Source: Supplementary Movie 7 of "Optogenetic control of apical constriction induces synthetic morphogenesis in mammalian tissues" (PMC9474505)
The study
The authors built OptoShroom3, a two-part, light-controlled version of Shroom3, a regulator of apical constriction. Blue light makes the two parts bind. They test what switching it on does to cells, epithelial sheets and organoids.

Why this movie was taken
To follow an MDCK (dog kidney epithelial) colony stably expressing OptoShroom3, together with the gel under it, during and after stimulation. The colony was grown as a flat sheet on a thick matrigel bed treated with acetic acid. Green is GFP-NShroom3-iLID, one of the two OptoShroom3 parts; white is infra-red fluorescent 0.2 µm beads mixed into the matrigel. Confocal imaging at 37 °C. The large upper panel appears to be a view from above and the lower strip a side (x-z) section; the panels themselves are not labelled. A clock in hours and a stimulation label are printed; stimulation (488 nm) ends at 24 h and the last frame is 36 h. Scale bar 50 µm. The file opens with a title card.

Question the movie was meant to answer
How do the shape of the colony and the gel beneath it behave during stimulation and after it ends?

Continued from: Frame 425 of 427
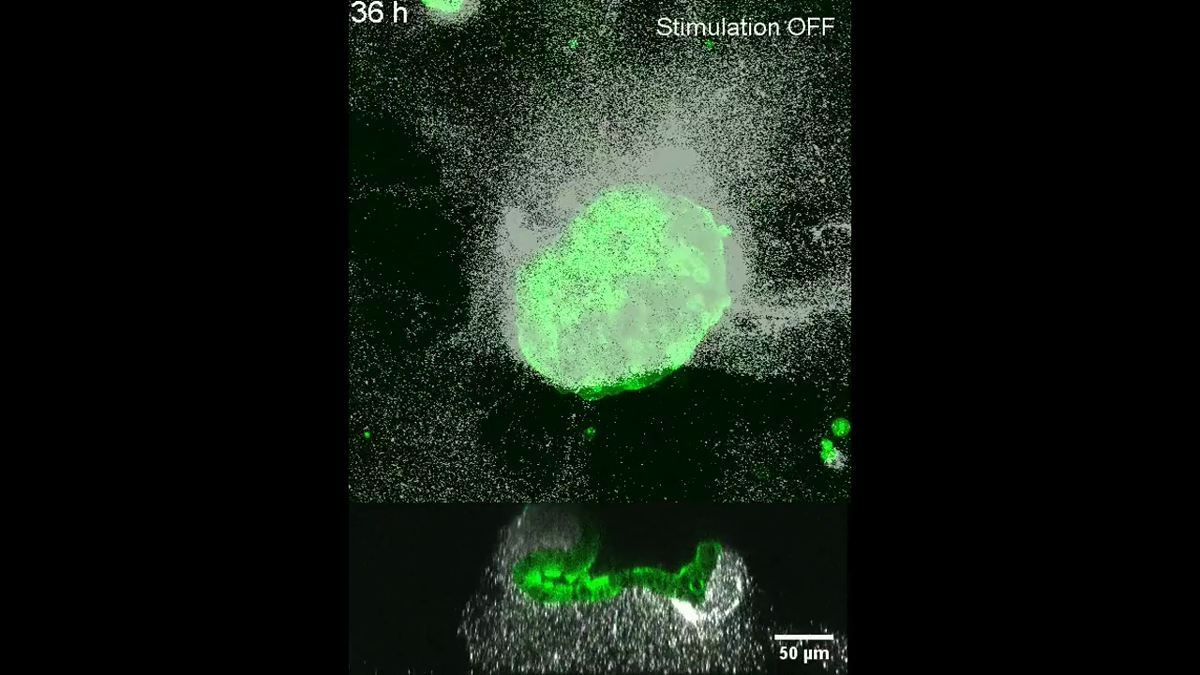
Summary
OptoShroom3 is designed to bring ROCK to apical actin in blue light, activating myosin II so that apices tighten while integrins hold the cell bases to the gel. This movie shows the resulting tissue shape, not ROCK or myosin activity. At 0 h the MDCK sheet already draped over a gel mound, with one margin grooved. By 4 h it had narrowed about 12% and the grooved margin was curling apical side inward. Between 8 and 12 h that rim rose into a standing fold, with beads climbing along its basal side. By 20 h rounded gel lobes lay beneath both margins and the central sheet had thickened from about 17 to 24 µm. Light ended at 24 h; shrinkage of the outline then nearly stalled, but the fold kept leaning inward. By 36 h it had nearly closed into an apical-lined pocket and the opposite margin stood upright. The colony's projected area fell by more than half. Folding probably combines contraction, rotation of the margins and gathering of adherent matrix. The later clock cycles replay the same colony.

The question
During stimulation the colony contracts and folds apical side inward, mainly at its margins, and the gel deforms with it (frames 251, 257, 269 and 282: 0, 4, 12 and 20 h). In the 12 h after stimulation neither unfolds; the fold closes further and the gel keeps its lobes (frames 294 and 307: 28 and 36 h). The movie clearly answers how the shapes behave in this colony. It only partly answers why. It contains no control, but the study's Supplementary Movie 6 does: there an unstimulated colony loses about 10% of its area in 4 h, then holds and stays flat to 24 h, while a stimulated one loses about 55% and folds. Light therefore probably drives the folding, though perhaps not all the early narrowing. A single apex in a flat monolayer reopens within roughly 10 min of darkness (Supplementary Movie 2), so the lasting shape needs something more. Persistent tension, permanent gel deformation and a fold past its tipping point, as in Drosophila mesoderm (PMC8896829), cannot be separated here. GFP imaging might briefly reactivate iLID, but did not fold the control.

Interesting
First, the two margins fold differently: one rolls into a pocket, while the other stays low until late, then stands upright. An existing groove, adhesion or gel stiffness may set where the sheet bends. The asymmetry is clear, its cause uncertain. Patterned gels, or light confined to chosen regions of several colonies, would test it.

Second, rounded, ringed bodies become distinct at the opposite margin between 24 and 26 h, and one persists to 36 h. A bright spot marked its site before light ended, so falling tension may not have started it. They could be small lumens or rounded cells; I am unsure which. Podocalyxin, ZO-1, nuclear and caspase-3 markers, with colonies kept in light beyond 24 h, would distinguish them.

Third, contraction of the outline and bending of the fold come apart when light ends: area falls 6–9% in the last 4 h of light and 1–2% in the next 4 h, while the fold's inner limb advances at least as fast. Lost light-driven tension may have halted only the contraction, or resistance may have caught up. One colony cannot decide. Ending light at different fold heights, with ROCK inhibition or gel digestion afterwards, would test this.

